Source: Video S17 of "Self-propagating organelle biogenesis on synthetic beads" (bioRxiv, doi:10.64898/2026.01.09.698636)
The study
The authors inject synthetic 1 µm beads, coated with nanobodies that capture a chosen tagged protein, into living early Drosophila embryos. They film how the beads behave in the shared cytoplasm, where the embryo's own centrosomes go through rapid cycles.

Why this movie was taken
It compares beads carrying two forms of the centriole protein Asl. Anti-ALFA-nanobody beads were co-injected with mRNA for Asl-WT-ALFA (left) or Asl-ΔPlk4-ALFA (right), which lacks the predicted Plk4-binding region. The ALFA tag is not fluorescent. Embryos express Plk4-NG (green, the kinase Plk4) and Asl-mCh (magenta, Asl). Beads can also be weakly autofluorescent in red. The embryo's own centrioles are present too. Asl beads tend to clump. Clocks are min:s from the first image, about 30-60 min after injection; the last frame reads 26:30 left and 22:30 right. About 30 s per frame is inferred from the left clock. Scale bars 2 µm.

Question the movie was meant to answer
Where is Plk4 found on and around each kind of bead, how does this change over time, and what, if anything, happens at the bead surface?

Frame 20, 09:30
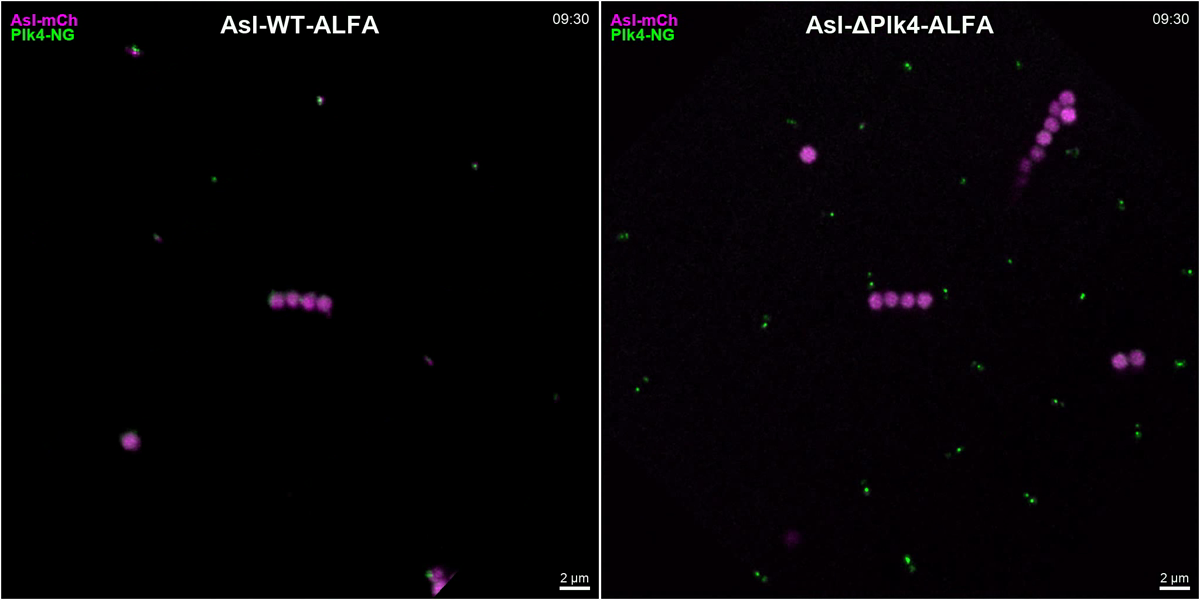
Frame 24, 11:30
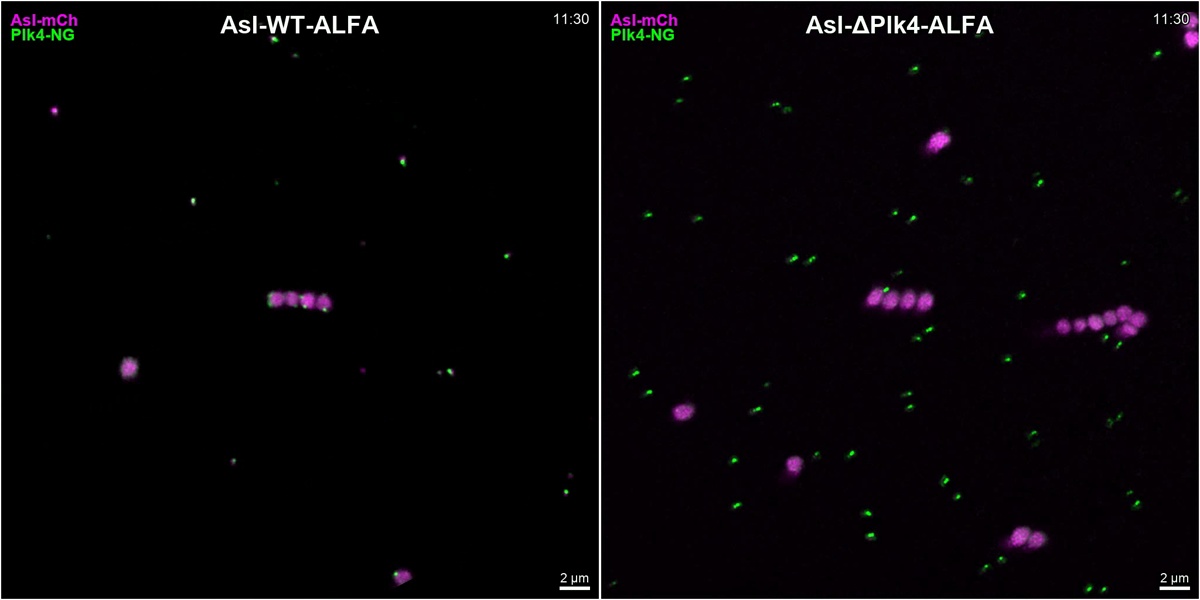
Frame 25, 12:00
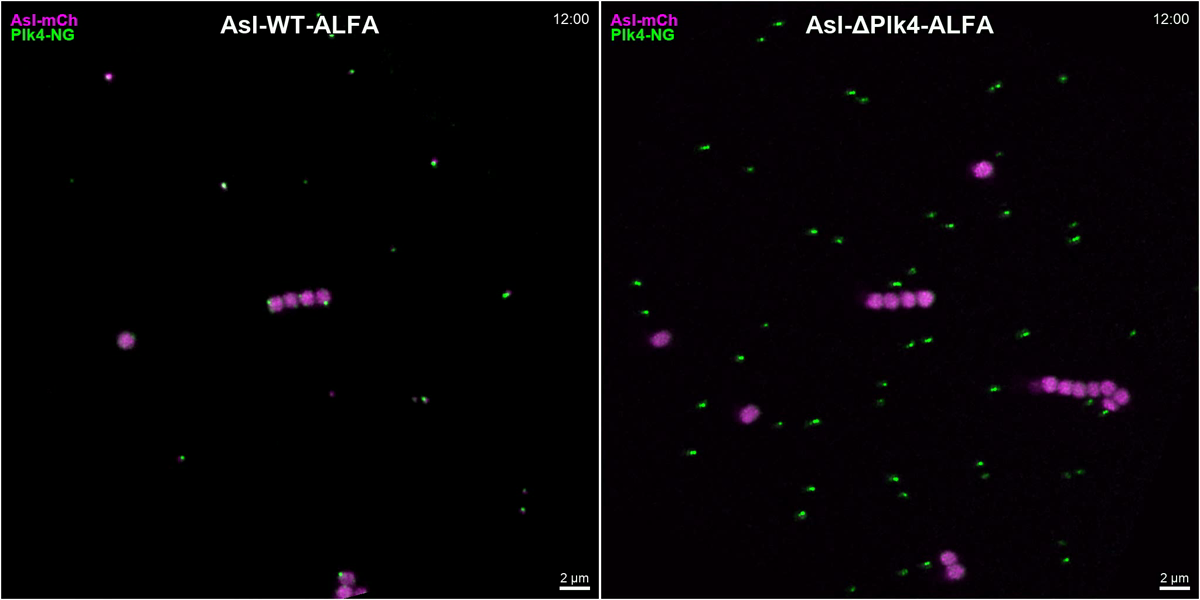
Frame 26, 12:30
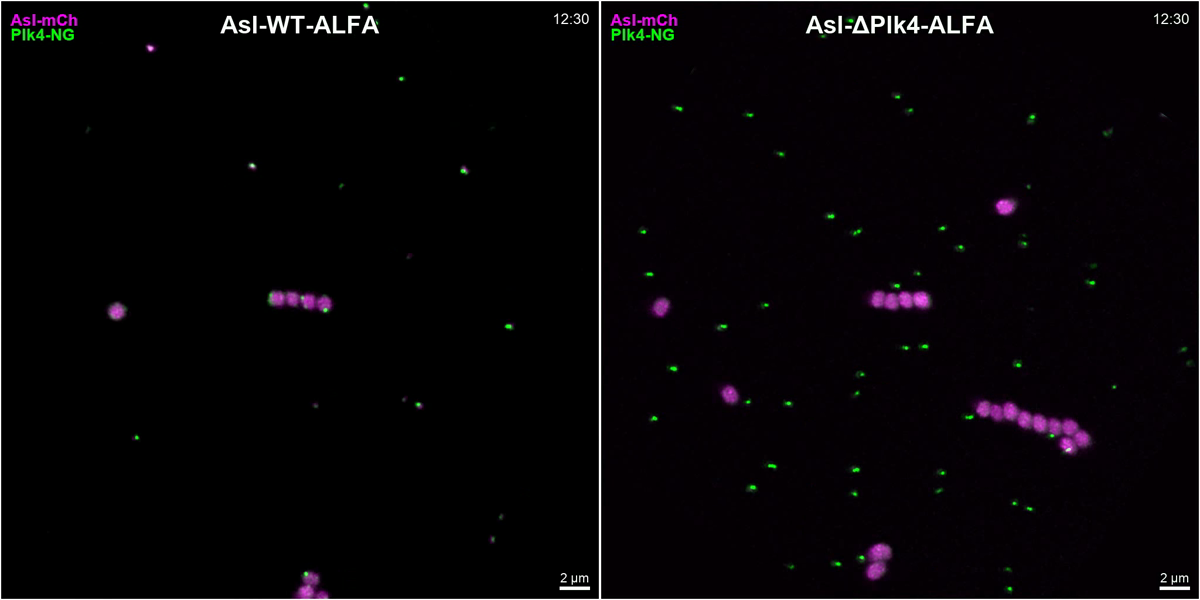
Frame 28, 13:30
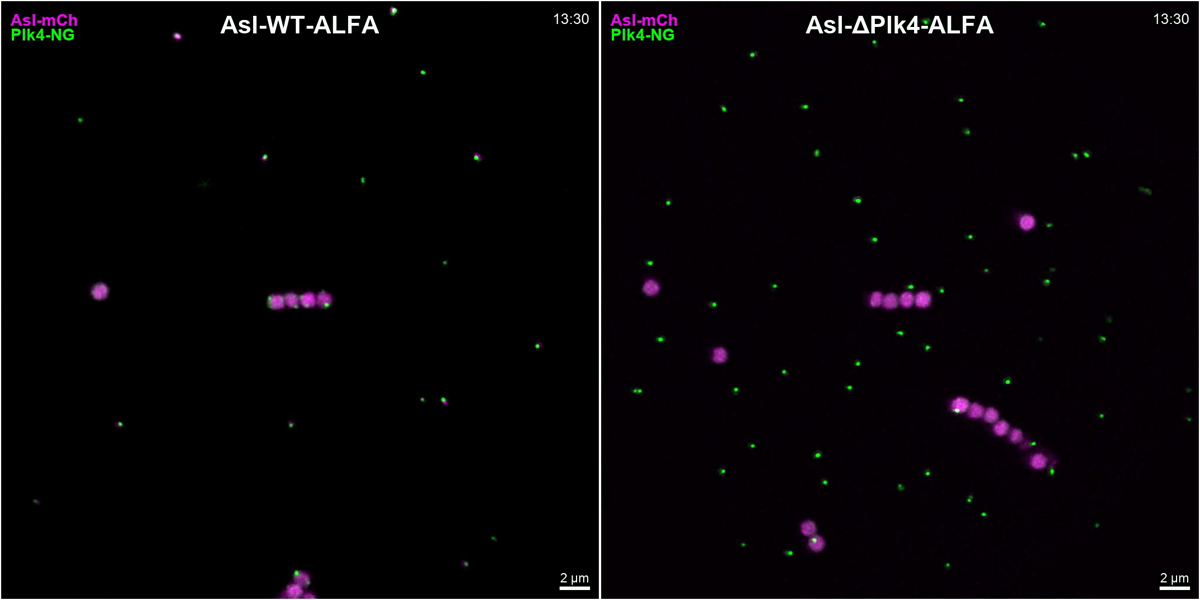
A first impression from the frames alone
The same wild-type Asl bead appears to release an Asl particle in two successive Plk4 cycles. Seen: a small Asl-mCh protrusion stands out from one end bead at 09:30 and is separate by 10:00. A second stands out from the same bead at 21:30, stays against it until about 22:30 and is clear by 23:00. Both leave while chain Plk4 is low, about one Plk4 cycle apart. Known: daughter centrioles disengage around mitotic exit, and Plk4 with Ana2 and Sas-6 starts daughters on Asl-bearing mothers. Inference: an Asl-coated sphere with no centriole beneath it may template and shed a centriole-like body once per cycle. The recurrence at one bead, and the lack of any comparable event on in-focus ΔPlk4 beads, favour this over chance contact. Sticking and release of an endogenous centriole, or a fragment of Asl coat, is not excluded.

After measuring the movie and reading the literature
One bead sheds centrosome-like particles in two cycles
One synthetic bead coated with the centriole protein Asl shed a small Asl-containing particle in each of two successive cell cycles; the source paper already reports such particles, and reports beads of other types making them in successive cycles.

Centrioles normally form on older centrioles. In this movie, beads coated with Asl recruit the kinase Plk4, and the question is whether one bead sheds an Asl-positive particle twice.

What is not tested comes first. There is no depth information, no Sas-6 or microtubule label on these particles, and one four-bead chain. Cause and mechanism therefore rest on the paper and its sister movies.

What is seen: one of the four beads shows a clear release in each of two Plk4 troughs. At 09:30 a knob of Asl-mCh stands out from the right end bead, and by 10:00 it is a free particle. A second knob appears at 21:30 and moves clear over the next two minutes. No particle is seen approaching beforehand. Both particles lack Plk4 when first free. Their later gain of Plk4 is plausible, but the tracks jump just before it. The particles leave from opposite sides of the bead, and the second does not leave from the side of the brightest Plk4 focus. A third, fainter particle of unknown origin is also present in the first trough.

Controls agree. By one rule, Plk4-negative red particles near beads gave 24 detections in the wild-type panel and 2 in the ΔPlk4 panel, although detections are repeat views and not separate releases. In Video S16 the wild-type clump has Sas-6 dots in 36 of 36 frames and the ΔPlk4 clump in none. Release in two cycles appears in two of five other movies opened: S20 (Asl beads) and S4 (Sas-6/Ana2 bead). I put release from the bead at about 95%; a centriole that stuck and left remains possible.

This is the paper's own finding. Figure 5E pictures the first event on this chain. The Video S17 legend describes release from Plk4 dots and the Plk4-negative start. Repetition by one bead is stated in the Video S4 legend and built into Figure S7. Only the second event on this Asl bead goes unpictured. Asl uptake at separation is long known for real daughter centrioles (PMC4046630).

One weak lead remains: foci may mark lasting sites on a bead. Plk4 patterns match between cycles two and three in four of four beads, but less well between cycles one and two. In S20 the match holds along the chain for Asl but does not tell upper from lower side, and it fails one of three comparisons for Plk4. Tracking foci in three dimensions on many isolated beads would test it.

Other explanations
1. An endogenous centriole or earlier CLiP sticks and leaves: about 4%. For: Plk4-positive particles lie near the chain in frames 1-6; entry through depth is not excluded. Cytoplasmic centrioles sit within 2.5 µm of the ΔPlk4 chain in most frames, 0-5 per frame, so nearness alone proves nothing. Against: no in-plane approach before 2 of 2 events, and both particles lack Plk4 when first free.
2. A torn fragment of Asl coat: about 1%. For: event 2 is dim and its Plk4 gain is insecurely tracked. Against: Fig 5E inset shows event 1 gaining Plk4; particles from Asl beads in S16 and S18 carry Sas-6.
3. Focus, compression or display artefact: under 1%. Each particle is followed over at least 3 frames and no left frame repeats.

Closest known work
Nearest: the source preprint (opened), which reports particle release from this bead and recurrence on Sas-6/Ana2 and Ana1 beads. Left as new: only that this one Asl bead also repeats, which is an expected extension.
PMC4046630 (opened, passages): in fly embryos new centrioles take up Asl only on separating from their mothers at the end of mitosis, and disengagement relicenses the mother. Same timing; the mother is a centriole, not a bead.
PMC7327525 (opened, passages): Plk4 oscillates at embryo centrioles with each duplication. No beads.
PMC10659181 (opened, passages): Turing model of Plk4 foci on a surface. No repeated release.
PMC7328145 (abstract): Sas-6/Ana2 particles without beads. PMC1885955 (abstract): overduplication and de novo centrioles. PMC6220262 (abstract): centriole release from deuterosomes.

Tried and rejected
Release from one fixed spot: rejected for the 2 clear events. Brightest Plk4 focus as the release site: failed for event 2. Suspicion that the ΔPlk4 panel cannot show Asl on small particles: not borne out, red median 61 on its green particles against 109 on the left, 93% at 40 or more. Release from ΔPlk4 beads: 2 detections against 24 by the same rule, but many of the 24 are repeat views of the same few particles and some lie near other WT beads or clumps with unknown origin, so this is not a count of releases. Site memory: mixed. Not run, because no data allow it: tracking in depth, a Sas-6 label on these two particles, and the fraction of Asl beads that repeat.

